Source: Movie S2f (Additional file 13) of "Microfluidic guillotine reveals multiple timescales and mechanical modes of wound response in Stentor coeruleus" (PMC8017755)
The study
The authors cut living Stentor cells lengthwise in a microfluidic "guillotine", follow how the fragments respond, and use chemical treatments to test which cell structures matter.

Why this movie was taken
It belongs to a set filming the cilia of the membranellar band (the dense band of cilia around the cell's anterior, used for feeding) in untreated, NiCl2-treated and KI-treated cells, before and after wounding. This cell was treated with potassium iodide (1% for 5 min, then washed; previously reported to inhibit contraction of the myonemes, the cell's contractile fibres) and wounded, according to the text in Regime 2, the faster-flow cutting condition. Single panel, greyscale light microscopy without a fluorescent marker, x20 objective, high-speed camera (5000 fps stated). The printed clock runs from 0.2 to 199.6 ms. Scale bar 50 µm. Nothing in the frames is labelled, so the band and the wound are not marked.

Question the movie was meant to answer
What do the membranellar band cilia do in a KI-treated cell after wounding?

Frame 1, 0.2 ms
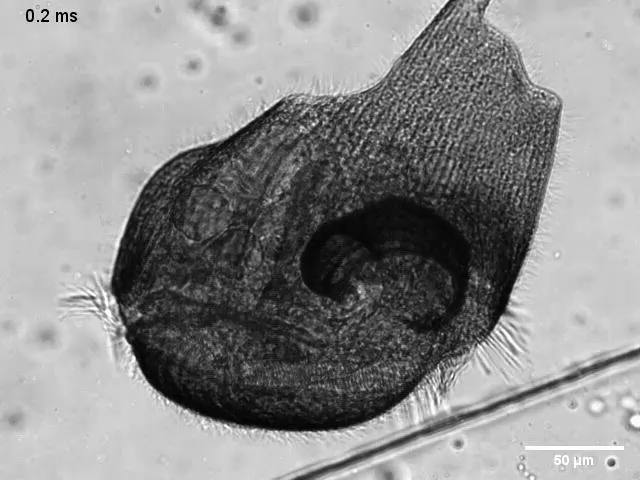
This is a single giant Stentor cell, whose cortex carries longitudinal rows of short body cilia between pigment stripes, with contractile myonemes beneath. Around the anterior, longer cilia are packed side by side into membranelles. In healthy cells these beat slightly out of phase with their neighbours, and the resulting metachronal waves drive food toward the mouth. KI was used to inhibit myoneme contraction, so the question is whether the band still beats in a wounded cell treated this way, or whether the drug or the injury also affects the cilia.

The cell is broad anteriorly and tapers posteriorly out of view, with its cortical rows well ordered. It is not rounded into a contracted ball, which fits inactive myonemes but does not prove it. Membranellar cilia, roughly 25–30 µm long, project where the band reaches the cell's edge: a tuft on one flank and a splayed group on the other. A finely striated strip between them is probably the band crossing the cell face, and the dark coil is probably the oral pouch. No open wound or escaping cytoplasm is evident; the angular shoulder could be a healed cut or just a fold. The differently angled cilia suggest different beat phases, but only later frames can show beating.

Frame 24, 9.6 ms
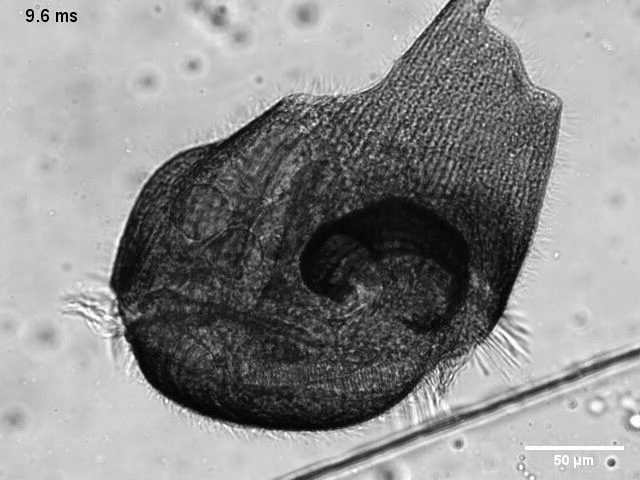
The membranellar cilia at one flank are moving, so neither KI nor cutting has left this part of the band rigid. Over about 9 ms, cilia that were splayed toward the tapering posterior swing down toward the broad anterior end, and the tuft gathers into a tighter bundle with strongly curved shafts near its base. The change builds gradually while the cell outline and more distant particles stay put, so drift or myoneme contraction cannot easily explain it. A small particle beside the tuft is carried 4–5 µm the same way, so the swing moves water. Dynein-driven sliding of axonemal microtubules probably bends the shafts.

The splayed group on the opposite flank changes much less. It may be in a slower phase of its stroke, or beating more weakly; this interval cannot tell which. In other Stentor, membranelles beat at 16–21 Hz (PMC7017328), so 9 ms would cover a fifth of a cycle or less. A return stroke is still needed to establish rhythmic beating, and a travelling phase shift to establish metachrony.

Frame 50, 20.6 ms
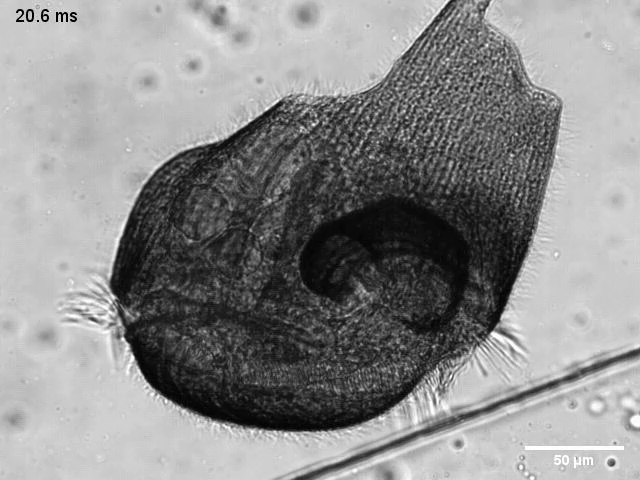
The membranellar cilia on the flank with the single tuft now make the return swing that was missing: they stay gathered and curved until about 15 ms, then reopen, and by 20.6 ms several again splay toward the tapering posterior. The particle beside the tuft is swept back the same way, so this half of the stroke also drives water. With the cell outline still in place, this back-and-forth bending points to active, dynein-driven beating despite KI and cutting. One reversal cannot give a beat frequency, and several overlapping membranelles contribute to this edge view.

On the cell face just inside the tuft, a dark crest appears about 28 µm from the edge at roughly 10 ms and moves toward the tuft. It is probably a phase shift passing along the band, although a single crest could be one group of shafts sweeping past.

On the opposite flank, the posterior part of the splayed group also changes angle and curvature, so these cilia are not rigid, while those nearer the anterior end barely move. A bright streak between the oral pouch and this flank shifts and fades, perhaps from cilia bending across the cell face.

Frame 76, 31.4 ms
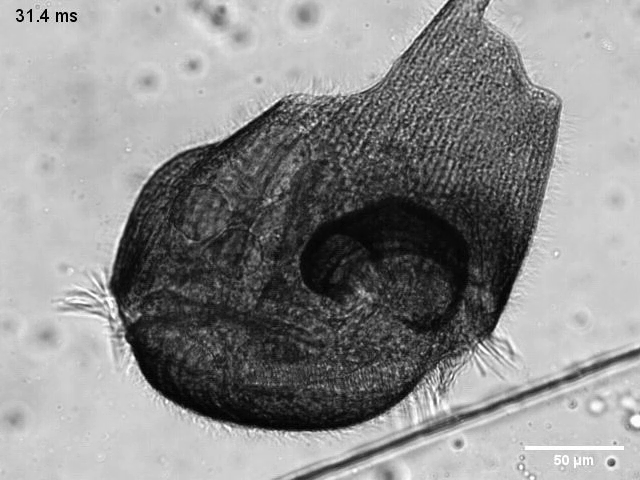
The membranellar cilia of the single tuft stay splayed, holding the posterior end of their stroke. The fan is fullest at about 26–31 ms and separates into distinct bundles, some reaching farther outward and some angled toward the tapering posterior, probably neighbouring membranelles at different phases. With only one gathering and reopening so far, the cycle lasts at least 20 ms, which is compatible with the 16–21 Hz measured in other Stentor (PMC7017328) but is not yet a frequency.

On the cell face inside the tuft, the dark crest continues toward the edge and comes within about 10 µm of it near 28–30 ms. It has covered nearly 20 µm in about 20 ms, at 0.7–0.9 mm/s, which fits a phase shift travelling along the membranelles.

On the opposite flank, the posterior cilia of the splayed group swing toward the anterior and their tips bend that way; the posteriormost only begin to turn back at about 31 ms. Those nearer the anterior end still hardly move, perhaps because they beat weakly or mostly along the line of view. The streak beside the oral pouch brightens again, fitting repeated ciliary bending there. The cell outline holds, so contraction is not moving the cilia.

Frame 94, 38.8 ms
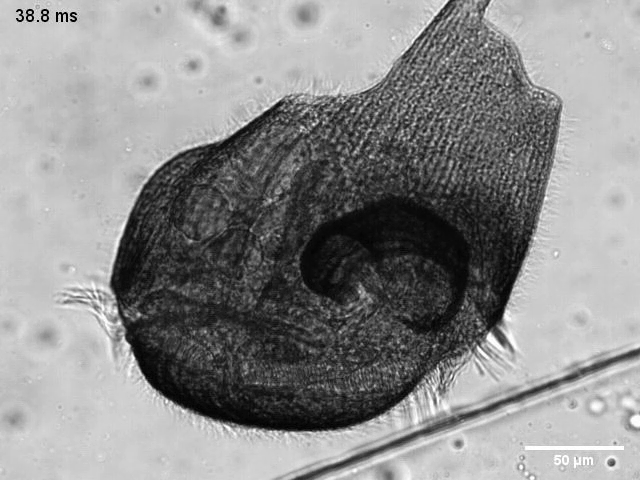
The membranellar cilia of the single tuft leave their posterior splay and begin to gather again, strengthening the case for repeated beating in this KI-treated, wounded cell. The shafts bend near their bases first, while the tips still point outward, so the bend seems to run from base to tip. By 38.8 ms several cilia cross the base and curve on the anterior side, but the tight bundle seen at 9.6 ms has not yet re-formed. One cycle is therefore longer than 29 ms.

On the opposite flank, the posteriormost cilia have turned back by about 31–33 ms, while their neighbours farther anterior are still swinging forward. The shafts between them are brought together into a thick bundle at the cell's corner. This ordered delay from posterior to anterior is what metachronal coordination would produce, although one pass does not establish it. The most anterior cilia on this flank still barely move. The streak beside the oral pouch dims, fitting another pass of bending cilia. The cell outline stays fixed, so contraction is not driving this.

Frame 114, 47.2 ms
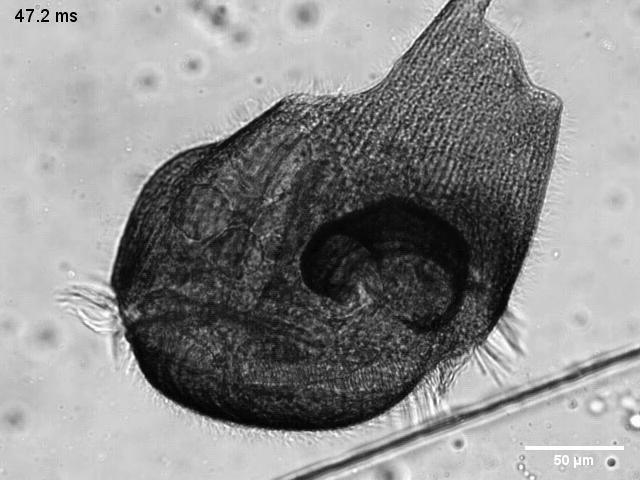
The membranellar cilia of the single tuft complete their second gathering at about 45 ms. The shafts close to the cell edge on the anterior side bow into tight loops, and by 47.2 ms these loops begin to swing outward. The matching position was near 10 ms, so one cycle takes about 35 ms, or 29 Hz. On the cell face inside the tuft, a new dark crest sets out toward the edge at about 42 ms, some 33 ms after the previous one, so this part of the band repeats at the tuft's pace and in the same direction.

On the opposite flank, the thick bundle at the cell's corner holds until about 42 ms, then separates into a fan tilted toward the tapering posterior. The cilia on its anterior side reverse only at about 41 ms, some 10 ms after the posteriormost ones and about 25 µm farther along the edge. A phase shift has therefore passed along this short stretch from posterior to anterior, as expected of local metachrony. The cilia beyond it, nearer the anterior, still barely move. The cell outline is unchanged, so dynein-driven bending remains the best explanation.

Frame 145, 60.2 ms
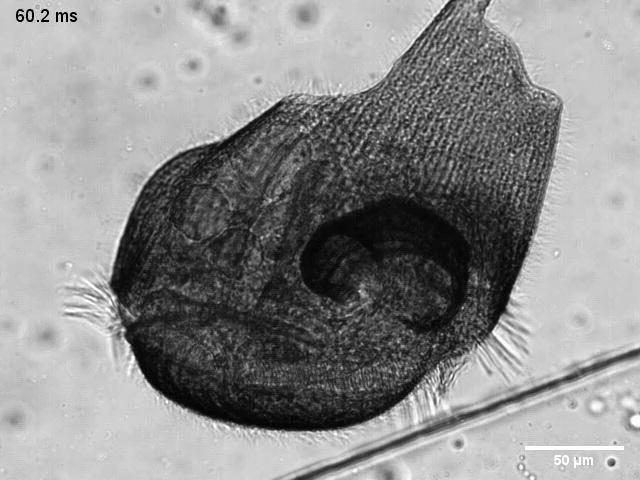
The membranellar cilia of the single tuft return to the splayed position a second time, so this part of the band has now gathered and reopened twice despite KI and cutting. The looped shafts straighten and sweep outward, then tilt toward the tapering posterior, reaching a fan of straighter shafts by about 60 ms. The previous full fan began to form near 26 ms, so the splay repeats after roughly 34 ms. This agrees with the 35 ms between gatherings and points to a fairly regular beat near 29 Hz.

The second dark crest on the cell face travels toward the tuft over the same period, fading into the tuft's base at about 62 ms. A repeat of the same movement makes a metachronal wave more likely than one stray group of shafts.

On the opposite flank, the fan at the cell's corner opens slowly into straighter, well-separated cilia with no abrupt swing. Those nearer the anterior remain almost still. The streak beside the oral pouch brightens from about 53 ms and stays bright, unlike the quicker changes in the tuft, so cilia there may be slower.

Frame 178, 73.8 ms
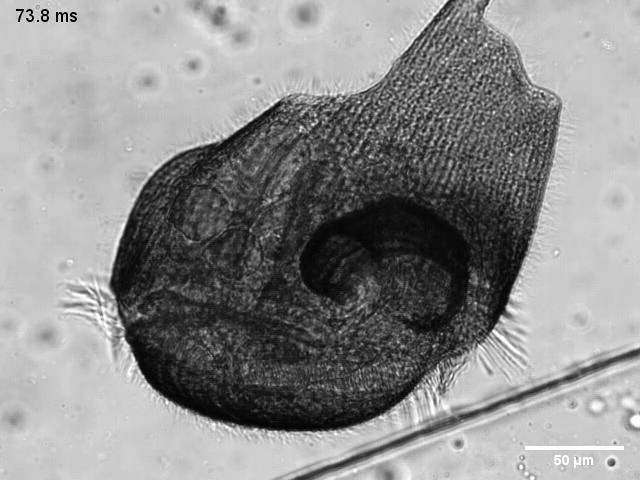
The membranellar cilia of the single tuft leave their splayed position much as they did one cycle earlier, so the beat remains regular. Until about 66 ms the fan is still open. Then shafts on the anterior side curve more strongly near their bases and lie closer to the cell edge, while the outer bundles keep their reach and some cilia still point toward the tapering posterior. With a cycle of about 35 ms, the third gathering is due near 80 ms, so this partial bending is on time. The bases again lead the tips, and overlapping membranelles are bent to different degrees at the same moment.

On the opposite flank, the fan at the cell's corner stays open, but its posterior shafts begin to tilt slowly toward the anterior, probably the start of their next swing. The more anterior cilia barely move, and the streak beside the oral pouch stays bright. The two regions are therefore not bending in step. The cell outline holds, so contraction does not explain either movement.

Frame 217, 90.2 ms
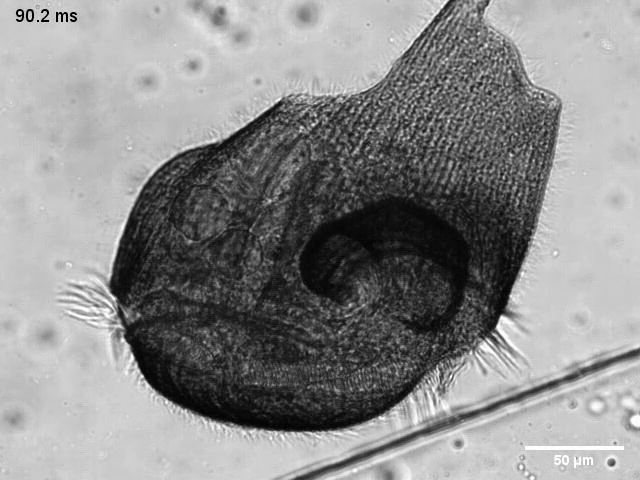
The membranellar cilia of the single tuft gather a third time, at about 82 ms, and begin opening again, so beating continues in this KI-treated, wounded cell. The anterior-side shafts bow into loops close to the cell edge, and by 90.2 ms they have swung outward, with some tilting back toward the tapering posterior. Gatherings near 10, 45 and 82 ms give intervals of about 35–37 ms, a steady rhythm near 28–29 Hz. A third dark crest on the cell face sets out toward the tuft at about 76 ms, keeping the same repeat and direction.

On the opposite flank, the posteriormost cilia at the cell's corner turn back at about 78 ms, and the next group along at about 88 ms, while those farther anterior are still swinging forward. Short, dark shafts and thicker bundles form between them, as a second phase shift passes from posterior to anterior.

Beside the oral pouch, the streak fades from about 82–86 ms and a darker band replaces it, fitting cilia swinging across the cell face. The more anterior cilia barely move, and the cell outline holds.

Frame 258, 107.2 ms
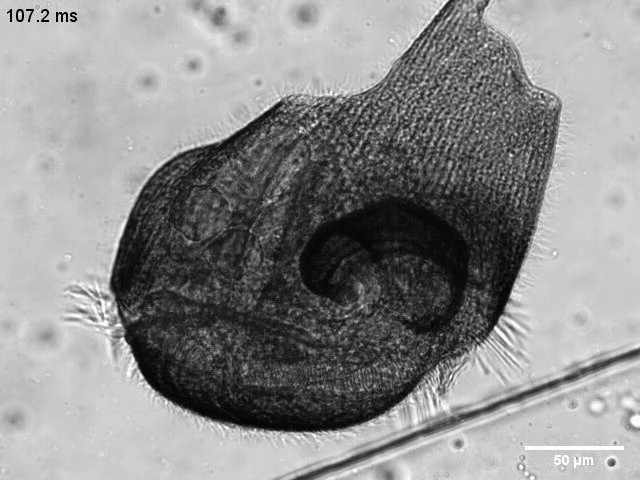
The membranellar cilia at the corner of the opposite flank finish their second bunching and open again, giving this region its own repeat despite KI and cutting. The short, dark shafts on the posterior side give way to bright, thick bundles by about 93–98 ms. The cilia on the anterior side of the corner reverse last, at about 97 ms, almost 20 ms after the posteriormost ones, so the phase shift again runs from posterior to anterior. The bundles then separate into longer, straighter cilia, and by 107.2 ms the fan is broad. The same anterior-side reversal came at about 41 ms, so this region's cycle is roughly 55 ms, or 18 Hz, though two events cannot establish a steady rate.

The single tuft completes its posterior splay at about 95–98 ms. Its posterior shafts then curve and shorten in view while others point straight outward, the start of another stroke. Its 35 ms cycle is much shorter than the corner's, so the two regions shift steadily out of phase. The darker band beside the oral pouch persists. The cilia farther anterior remain nearly still.

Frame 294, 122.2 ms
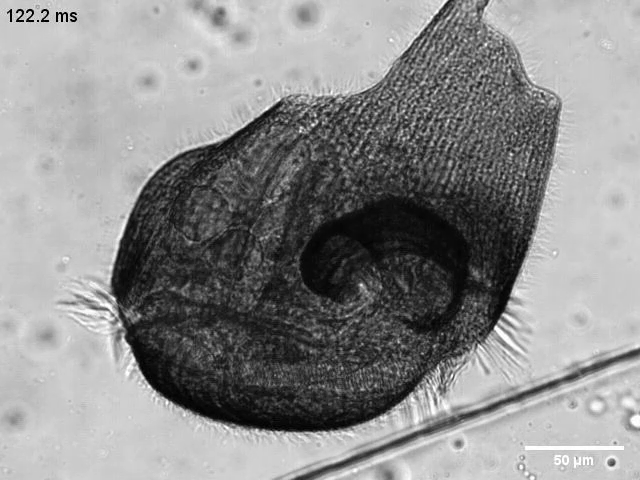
The membranellar cilia of the single tuft go through a fourth gathering and begin to reopen, so beating persists in this KI-treated, wounded cell. Until about 110 ms, shafts cross at different angles near the base. By 112–117 ms more of them bend together into curved bundles on the anterior side, then from about 119 ms these swing outward into longer, more parallel shafts. The full posterior splay has not returned. With gatherings near 10, 45, 82 and 115 ms, the cycle averages 35 ms, or about 29 Hz, and the intervals differ by only a few milliseconds. A fourth dark crest sets out across the cell face toward the tuft at about 109 ms, so wave and tuft keep the same pace.

On the opposite flank, the fan at the cell's corner stays open and shifts only slightly, again out of step with the tuft. The dark band beside the oral pouch, present since about 85 ms, deepens to its darkest near 119 ms, so cilia there seem to move slowly. The more anterior cilia barely move, and the cell outline holds.

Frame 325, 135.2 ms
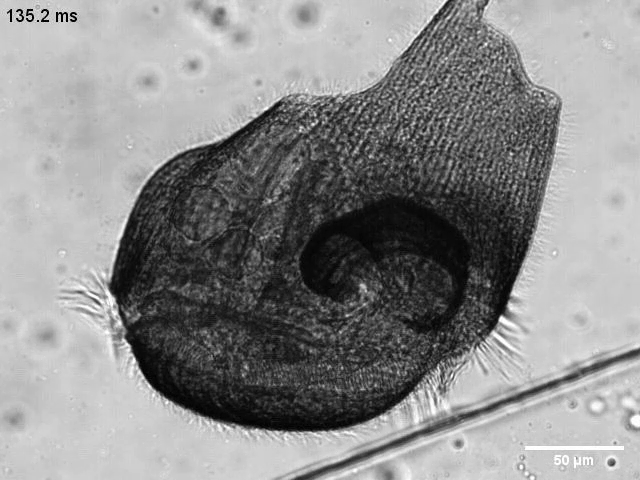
The membranellar cilia of the single tuft complete their fourth reopening, restoring the posterior splay that was still missing and showing that beating continues in this KI-treated, wounded cell. From about 124 ms shafts tilt progressively toward the tapering posterior, and by 131–135 ms they form a fan of longer, straighter bundles, while some on the anterior side stay curved close to the cell edge. Full splays near 28, 62, 96 and 134 ms repeat every 35 ms on average, matching the spacing of the gatherings at about 29 Hz. Each splay lasts several milliseconds, so its timing is approximate. The fourth dark crest on the cell face reaches the tuft's base at about the same time.

On the opposite flank, the corner fan stays open, but its posterior shafts begin to tilt toward the anterior again, probably the start of a third swing. The more anterior cilia barely move. The dark band beside the oral pouch gives way to a bright streak from about 127 ms, fitting continued ciliary movement there. The cell outline holds.

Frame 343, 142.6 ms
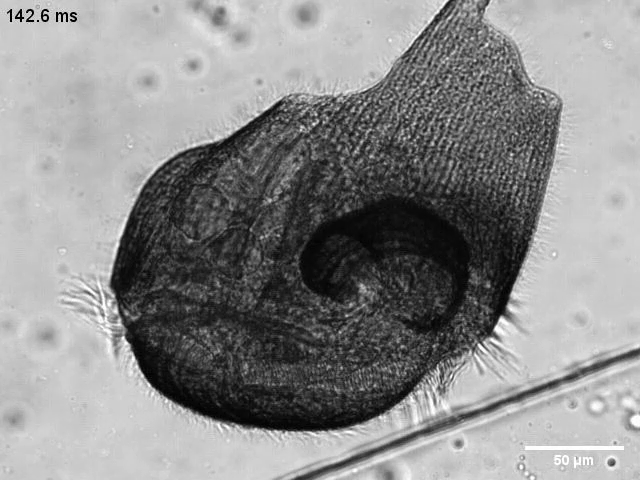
The membranellar cilia at the cell's corner, on the flank with the splayed group, begin to bunch again, so the slow rhythm suggested there now has a third event. They start as long, well-separated shafts. From about 139 ms those on the posterior side look progressively shorter, thicker and darker, and the posteriormost turn back at about 142 ms while their neighbours still swing forward. The same turn came near 31 and 78 ms at this edge of the group. The two intervals differ, but they average about 55 ms, or 18 Hz.

The single tuft leaves its full splay gradually: its shafts become more curved and cross near the base, while several still point outward or toward the tapering posterior. Its 35 ms cycle is clearly shorter, so the two regions beat at different rates, which explains their shifting phase relationship. Whether KI, wounding or normal variation causes this cannot be told from one cell. A fifth dark crest starts across the cell face toward the tuft at about 138 ms, the more anterior cilia barely move, and the cell outline holds.

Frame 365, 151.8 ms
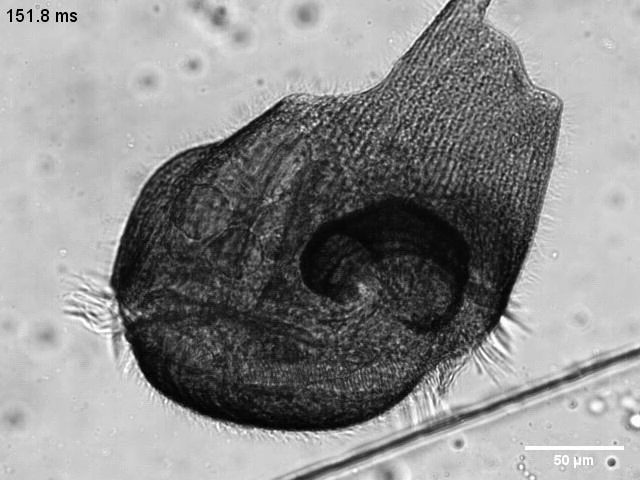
The membranellar cilia of the single tuft gather a fifth time, so this part of the band keeps beating in the KI-treated, wounded cell. Shafts that crossed near the base and pointed partly toward the tapering posterior draw into fewer, thicker, curved bundles by about 149–152 ms. Gatherings near 10, 45, 82, 115 and 150 ms average 35 ms, or 29 Hz. The fifth dark crest crosses the cell face toward the tuft meanwhile.

At the cell's corner on the opposite flank, the reversal moves along the edge, from the posteriormost cilia at about 142 ms to those on the anterior side at about 150 ms. This third ordered pass makes a travelling phase shift here more than a chance overlap. The short, dark posterior shafts give way to brighter, thicker bundles as the fan begins to reopen.

A dark band replaces the streak beside the oral pouch at about 147–152 ms; the previous such change came at 82–86 ms. Cilia there therefore seem to repeat every 65 ms or so, nearer the corner's slow pace than the tuft's. The more anterior cilia barely move, and the cell outline holds.

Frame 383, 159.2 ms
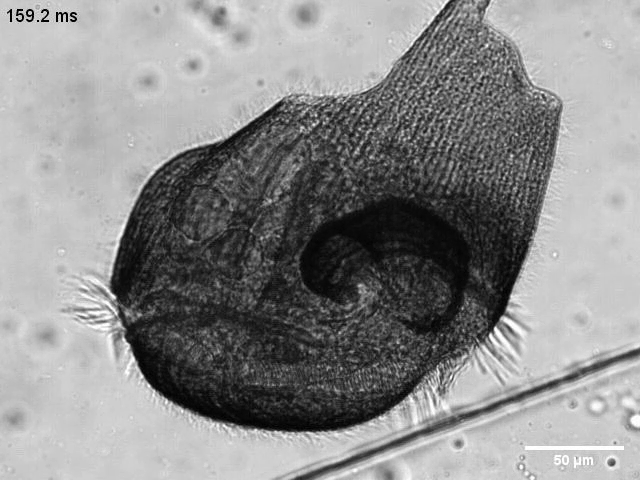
The membranellar cilia of both visible regions open after bunching, so each follows its own repeat in this KI-treated, wounded cell. At the cell's corner on the flank with the splayed group, thick bright bundles give way over about 7 ms to longer, straighter, well-separated shafts. The matching spread followed the previous bunching at about 98–107 ms, which fits a cycle near 55 ms, or 18 Hz.

The single tuft loosens from its fifth gathering. Its curved bundles separate and swing outward, and by 159.2 ms some on the posterior side tilt toward the tapering posterior, although the full splay has not returned. The dark crest on the cell face comes within about 10 µm of the tuft. Both regions are opening together now, but their different cycles make this a passing overlap rather than coordination between flanks.

The dark band beside the oral pouch deepens around 153–158 ms, probably as cilia sweep across the cell face. The more anterior cilia barely move, and the cell outline holds.

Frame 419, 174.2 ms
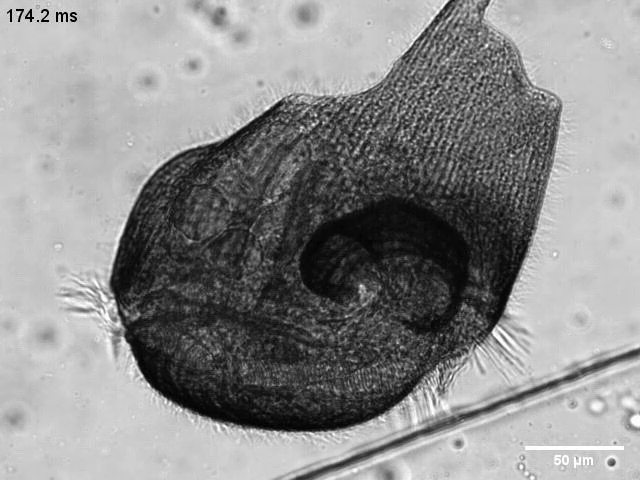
The membranellar cilia of the single tuft pass through a fifth reopening and start to leave it, so beating continues in this KI-treated, wounded cell. By about 164–169 ms the bundles are longer and better separated, with some tilted toward the tapering posterior. By 174.2 ms shafts cross near the base and several curve close to the cell edge, while the outer bundles keep their reach. The previous full splay was near 134 ms, so this one arrives on the roughly 35 ms cycle. The fan looks narrower than the last, probably because overlapping membranelles are at different phases. A sixth dark crest sets out across the cell face toward the tuft at about 171 ms.

At the cell's corner on the opposite flank, the fan stays open and broadens slowly into thinner, straighter shafts, as it did after the previous bunching. This fits its slower rhythm of about 18 Hz. Beside the oral pouch, a bright streak replaces the dark band from about 165–170 ms, probably as cilia there change angle. The more anterior cilia barely move, and the cell outline holds.

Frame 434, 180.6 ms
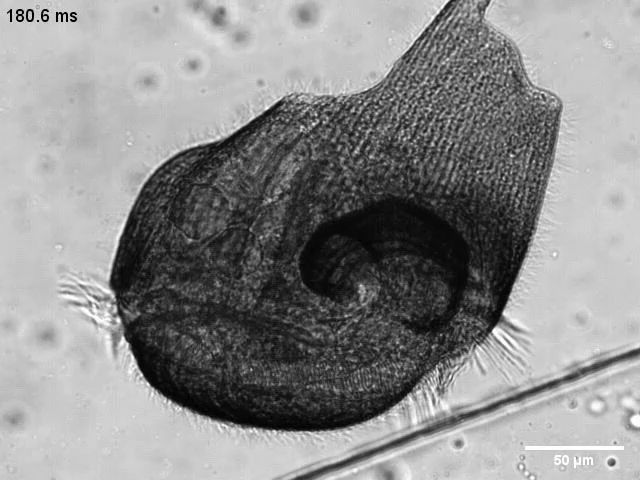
The membranellar cilia of the single tuft move further into another gathering, so beating continues in this KI-treated, wounded cell. The shafts that crossed near the base at 174 ms line up over about 6 ms into fewer, thicker bundles, while curved shafts brighten close to the cell edge on the anterior side. The outer bundles still reach well outward, so the gathering looks incomplete. With the fifth gathering near 150 ms and a mean cycle of about 35 ms, a sixth is due near 185 ms, so the timing fits so far.

At the cell's corner on the opposite flank, the fan stays open, but a dark, thick shaft stands out at its posterior edge, as one did at 20.6 ms, when that edge was swinging forward. With a cycle of about 55 ms, the posterior edge should next turn back only after 190 ms. The bright streak beside the oral pouch stays bright, reaching its maximum near 178 ms between two dark bands. The more anterior cilia barely move, and the cell outline holds.

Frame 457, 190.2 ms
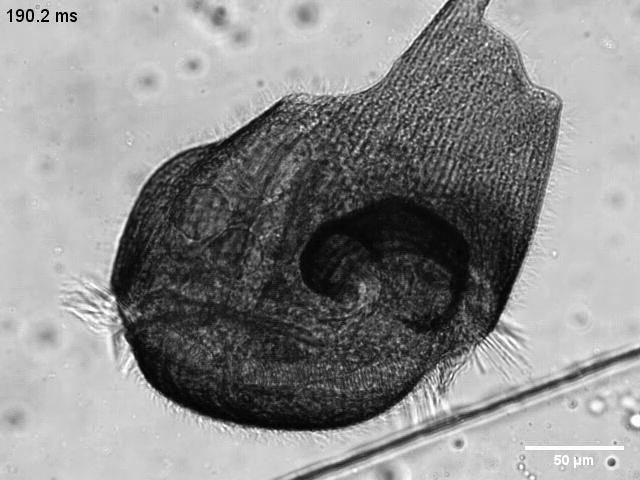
The membranellar cilia of the single tuft reach their sixth gathering close to the predicted 185 ms, then begin to reopen, so this part of the band keeps its rhythm in the KI-treated, wounded cell. By about 184–185 ms the shafts on the anterior side bow strongly and their bundles lie close to the cell edge. From about 187 ms they swing outward, and by 190.2 ms they are straighter and more parallel, with some tilting toward the tapering posterior. Six gatherings between about 10 and 184 ms average 35 ms per cycle, or roughly 29 Hz, with intervals of about 33–37 ms. Repeated dynein-driven bending remains the best explanation, since the cell outline holds. A crest has crossed the cell face toward the tuft in each of these cycles, so the membranelles here are phased as well as active.

At the cell's corner on the opposite flank, the fan stays open, while the dark shaft at its posterior edge thickens into a wedge. This may be the start of the bunching expected after 190 ms. The more anterior cilia barely move.

